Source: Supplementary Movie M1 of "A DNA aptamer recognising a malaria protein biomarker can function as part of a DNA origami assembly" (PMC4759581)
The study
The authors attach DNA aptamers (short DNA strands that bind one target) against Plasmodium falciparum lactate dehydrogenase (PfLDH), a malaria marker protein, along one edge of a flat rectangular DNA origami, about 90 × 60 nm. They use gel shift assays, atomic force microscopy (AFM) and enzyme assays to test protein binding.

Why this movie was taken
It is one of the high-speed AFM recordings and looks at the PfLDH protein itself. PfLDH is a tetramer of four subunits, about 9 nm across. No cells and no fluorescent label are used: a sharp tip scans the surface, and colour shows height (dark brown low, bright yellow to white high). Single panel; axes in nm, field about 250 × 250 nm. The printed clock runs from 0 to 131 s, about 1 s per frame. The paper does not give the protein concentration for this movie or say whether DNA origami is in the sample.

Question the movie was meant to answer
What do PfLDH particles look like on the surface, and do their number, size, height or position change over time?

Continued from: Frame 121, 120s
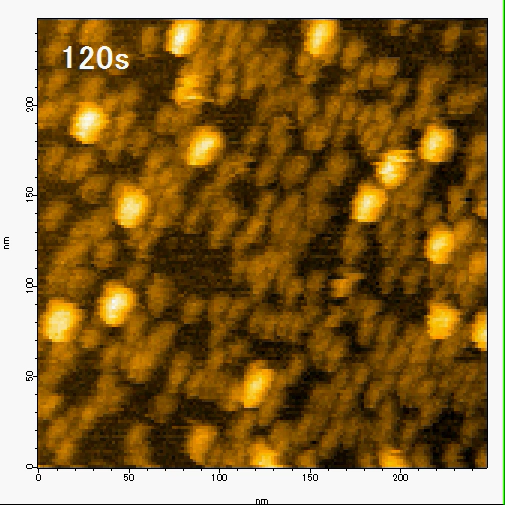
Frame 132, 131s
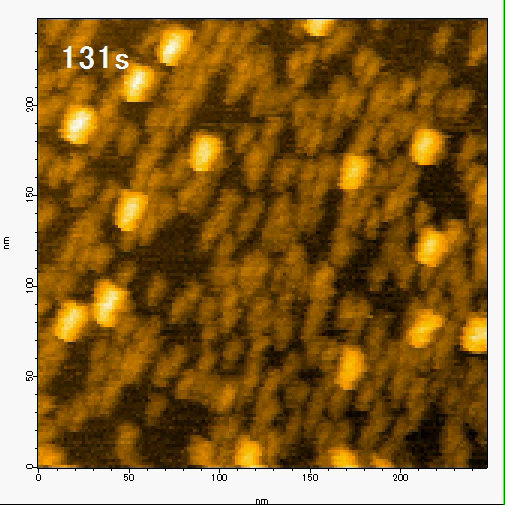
PfLDH ends the recording with its tall form still turning over, at about sixteen particles, counting edges, as at 120 s. At right, the pair of touching particles splits in fate: at 124 s the lower is shrunken while the upper is streaked, and by 125 s only one tall particle remains. It keeps jumping 10 to 20 nm between scans until about 127 s and then holds still. Probably the lower tetramer loosened while its partner, loosely held, resettled intact.

A particle near the centre is whole at 122 s, cut short at 123 s and gone by 124 s, whereas another from 122 s, nearer the bottom, lasts to the end at slightly reduced height. The faded upper-left particle is low by 121 s; a tall one stands about 25 nm away only at 124 s, with the low remnant still in place, so a replacement is likelier than a hop. An upper-right arrival, tall at 125 s, dims at 129 s and is low by 130 s, again staged.

Since the start, tall particles have roughly tripled and low protein has spread to cover rather more than half of the ground, as imaged by a broadening tip, consistent with continued delivery and partial dissociation, though tip force remains a possible cause.

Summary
PfLDH is the four-subunit enzyme that regenerates NAD⁺ for glycolysis in the malaria parasite. Here it is imaged away from the cell, so the movie reports adsorption and stability, not catalysis. Protein appears from solution as tall, compact particles about 14 by 22 nm, probably single tetramers broadened by the tip. Their stay ranges from a single scan to more than 100 s: two near the top and upper left can be followed from 25–28 s to the end. Some slide or hop intact, and many give way in place to low pieces, probably dimers, subunits or flattened protein. Breakup is clearest at 4–5 s, 24–27 s, 48–49 s and 98–101 s.

Tall particles rise from about five at 0 s to about eleven at 44 s and seventeen at 69 s. They then fluctuate between roughly thirteen and eighteen, with about sixteen at 131 s, because landings and losses come in bursts. Low protein accumulates throughout, from about 5% of the ground at 0 s to about a quarter at 44 s, a third at 69 s and rather more than half at 131 s, areas that include tip broadening.

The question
The movie answers this partly. It clearly shows two forms, tall and low, well separated in height with few particles between them. Both become more numerous to about 69 s; after that only the low form keeps rising. Tall particles keep about the same size, so they do not grow into larger aggregates. Individuals lose height when they convert (24–27 s, 48–49 s, 98–101 s, 118–120 s), and some change position while whole (95–96 s, 119–120 s). At least one move was probably made by the tip: at 79 s a tall particle is drawn out along one scan line and stands about 115 nm away a second later.

It does not establish what the two forms are. No height scale is printed, the display scale changes, and lobes cannot be counted as subunits. Lactate dehydrogenase tetramers are dimers of dimers in the well-studied human enzyme [PMC8010463], so dimers are the natural first product, but that is inference. In another recording from this study (Movie M4), where protein is sparser, a tall particle on bare ground becomes just two touching low lobes between 20 and 21 s, which fits the same reading. At about one scan per second, a hop often cannot be told from breakup plus a new landing. No origami or aptamer binding is recognisable.

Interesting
Staged collapse: some particles pass through intermediate height before becoming low (24–26 s, 98–101 s, 118–120 s). At 98 s the first step falls within one scan, with the tip on the particle. This could be a tetramer loosening through dimers. Confidence is moderate for the stages, low for dimers. High-speed AFM tips can break even streptavidin from biotin [PMC7496922], so tip damage is a real rival. Chemically crosslinked PfLDH should resist collapse; varying tip force and line rate would separate tip damage from surface-driven dissociation, and mass photometry would show which species exist in solution.

A plateau in tall particles while low protein accumulates: after 69 s the tall form fluctuates without a lasting rise, as expected if supply from solution is matched by conversion to a more firmly held low form. The tall form is not simply a brief precursor, because several particles outlast 50 s. Confidence is moderate. Changing protein concentration, or washing free protein away, should shift or drain the short-lived tall particles first.

Unequal lifetimes and weak contacts: similar particles last from one scan to over 100 s, and touching pairs separate (56 s) or lose one member (83 s). This suggests orientation or local surface affects stability, and that contact gives little protection. Confidence is low; tracking many particles on different surfaces, with faster scans, would test it.

